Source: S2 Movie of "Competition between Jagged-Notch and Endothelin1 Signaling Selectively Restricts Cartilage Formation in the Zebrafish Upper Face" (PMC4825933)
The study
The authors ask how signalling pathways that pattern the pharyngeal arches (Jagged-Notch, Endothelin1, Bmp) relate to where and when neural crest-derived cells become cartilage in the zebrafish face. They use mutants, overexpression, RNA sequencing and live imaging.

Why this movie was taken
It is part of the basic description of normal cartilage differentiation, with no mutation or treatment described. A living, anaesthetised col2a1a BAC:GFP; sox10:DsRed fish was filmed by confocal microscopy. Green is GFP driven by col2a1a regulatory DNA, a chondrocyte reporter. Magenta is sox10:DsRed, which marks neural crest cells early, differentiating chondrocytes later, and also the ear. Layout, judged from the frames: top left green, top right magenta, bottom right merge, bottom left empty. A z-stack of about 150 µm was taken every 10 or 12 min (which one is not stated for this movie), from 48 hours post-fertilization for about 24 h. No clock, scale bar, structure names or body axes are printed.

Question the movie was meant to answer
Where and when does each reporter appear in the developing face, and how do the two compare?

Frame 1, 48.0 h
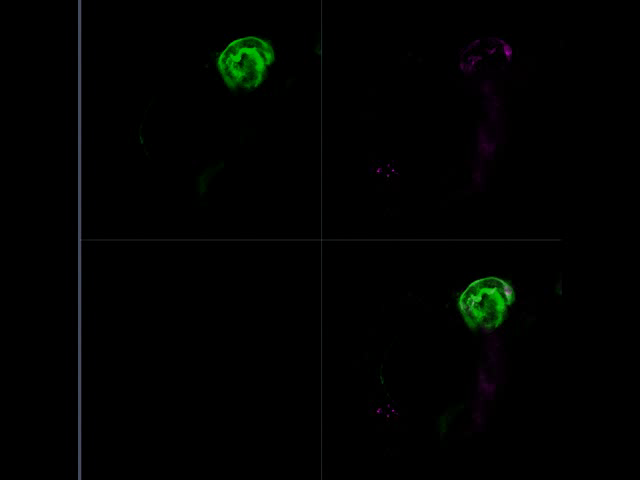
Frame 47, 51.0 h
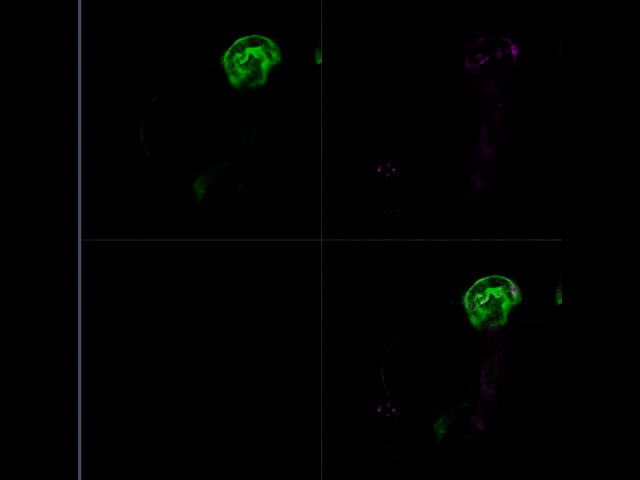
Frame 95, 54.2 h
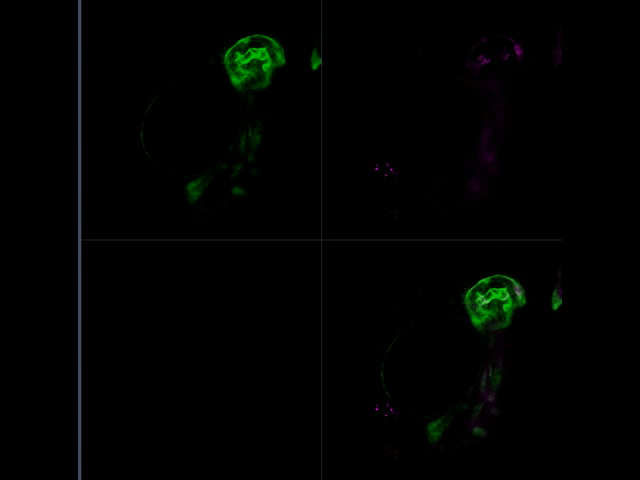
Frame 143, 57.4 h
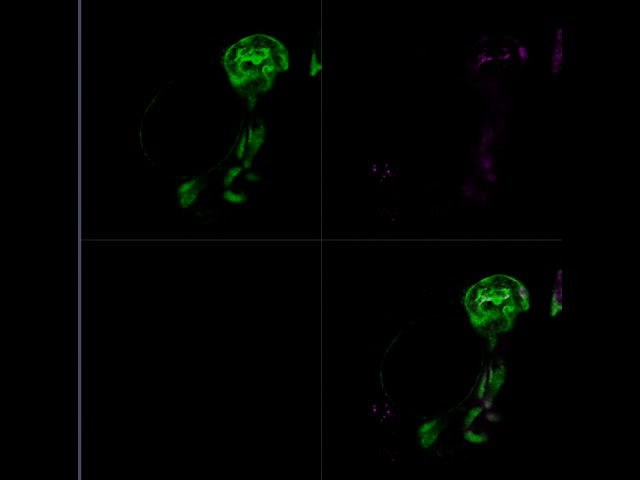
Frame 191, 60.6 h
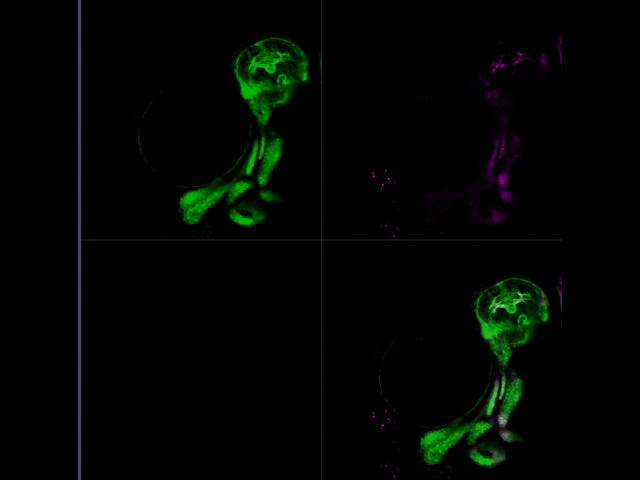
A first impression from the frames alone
GFP and DsRed appear in opposite order along the skull base. Seen: GFP is present at 48 h in the front patch, while the narrow rods gain it from about 52–54 h and the wedge becomes clear from about 56 h. Chondrocyte-stage DsRed runs the other way: the rods show it by about 57 h, but the front patch has only a trace from about 60 h and stays DsRed-poor relative to the rods to 72 h. Inference: a fixed delay from GFP to DsRed, such as fluorophore maturation, cannot give both orders. The front plate and rear rods may use sox10 differently.

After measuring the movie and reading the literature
Front palate cartilage: green first, red late
In one filmed fish, the front roof-of-mouth cartilage showed the green cartilage reporter before the four jaw and hyoid cartilages measured, but showed the red one only after the first two of them, about ten hours after its own green by the main thresholds.

What cannot be settled comes first: the cause needs timed sox10 and col2a1a transcripts, and the green half rests on one fish, because the only other movie lacks that reporter.

The first reader saw a real mismatch but misnamed the anatomy. The paper's Fig 2 identifies the front patch as ethmoid, the thin rods as palatoquadrate and symplectic, and the wedge as hyomandibula. Only the ethmoid is skull base, so no gradient along one structure is being reversed.

I followed five elements through 121 unique stacks, with 60 shifted or resized regions and a sweep of criteria. Green appears first in the ethmoid by 6 of 6 criteria and in 60 of 60 variants: about 50 h, against 53-54 h for ceratohyal, palatoquadrate and symplectic and 56 h for hyomandibula. Red rises in the ethmoid after both rods by 7 of 7 criteria. Its delay from green to red is about 10 h or more, against 4.6-8 h elsewhere, and is the longest in 42 of 42 criterion pairs.

Three results narrow this. The margin over the next element falls from 6.6 h to 0.6 h when a high green criterion is paired with scaled red. The ethmoid's red rank moves between third and last of five: last at fixed rises of 40 or 60 grey levels, which favours the reader, but third or fourth when each curve is scaled, because ethmoid red ends 2-2.8 times dimmer. And the hyomandibula is late in both colours. Opposite orders are therefore not established; one element changing rank is. Green saturation from about 61-63 h makes late ratios unusable.

In S1, a different fish, ethmoid red again follows both rods (40 of 40 variants, 5 of 5 criteria), but precedes the hyomandibula by 3 of 5, and it is not dimmer than the hyomandibula to any degree like that in S2.

A single maturation delay does not fit. Simple depth loss predicts the wrong bias (established optics). Dimness explains part of the red delay, not the early green.

The paper prints both halves: ethmoid arrowed in green at 54 h and in red at 65 h. Its text gives one sequence for both markers and a green lead through likely transgene effects, with no remark on the ethmoid in the passages read. Elsewhere, col2a1a mRNA is reported with sox10:EGFP in trabeculae at 48 h, and a legend describes sox10 transcripts in palate cartilage at 48 and 72 h. The simplest inference is early col2a1a with weak, late reporting by this sox10 transgene (0.5). True uncoupling remains possible (0.12).

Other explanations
1. One fixed delay for all elements (for example fluorophore maturation): lags of 4.6 to at least 10.3 h speak against it, and Et is longest in 42 of 42 criterion pairs. 0.03 as whole cause.
2. Amplitude and detection threshold: Et red ends 2-2.8x dimmer, and its red rank moves from 5 to 3 on scaling. It explains much of the late red relative to Hm and Ch, not the early green nor the 1-2 h behind the rods. 0.25 as main cause.
3. Depth or eye cover: Et is the first green element, and red light scatters less (established optics), so simple depth loss predicts the opposite. Tissue movement is not excluded. 0.05.
4. Residual crest DsRed in the arch band (rod baselines 14-17, Et 1; clear in S1): blurs earliest Sy and Pq onsets. 0.05.
5. True uncoupling of sox10 from col2a1a in the neurocranium: 0.12; needs mRNA.

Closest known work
Nearest: PMC4825933 (source, opened in passages and Fig 2): prints both Et arrows, one common sequence, and a GFP lead. New here: per-element lags and Et as the exception, in one fish.
PMC9589970 (opened in passages): col2a1a mRNA with sox10:EGFP signal in trabeculae, Meckel's and quadrate at 48 hpf. Same: early col2a1a in trabeculae. Differs: fixed time point, other sox10 transgene, no order.
PMC7774891 (opened in passages): legend describes sox10 RNAscope in palate cartilage elements at 48 and 72 hpf. Differs: no timing against col2a1a or jaw.
PMC2791760 (opened in passages): sox9a/b and col2a1 in arches, and Hedgehog control of neurocranial sox9a; no live comparison.
PMC6398980 (abstract only): sox10 and col2a1a mark growth plate chondrocytes, much later.

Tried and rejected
First fixed-ROI photometry lost Pq and Meckel's during drift; replaced by local-maximum tracking with more key positions, 60 perturbations and a criterion sweep. Meckel's and the ethmoid shaft dropped as untrackable. A global gain step at 60 h: ear green stays 127-138 from 56 to 64 h and ear red 56-64 from 58 to 64 h, so no. My earlier statement that Hm is always last in red was wrong: at +40 and +60 Et is last. A shoulder in Et GFP near 53-54 h could be movement; not claimed. Nine searches found no per-element reporter lag; older anatomical papers may be outside this open collection.

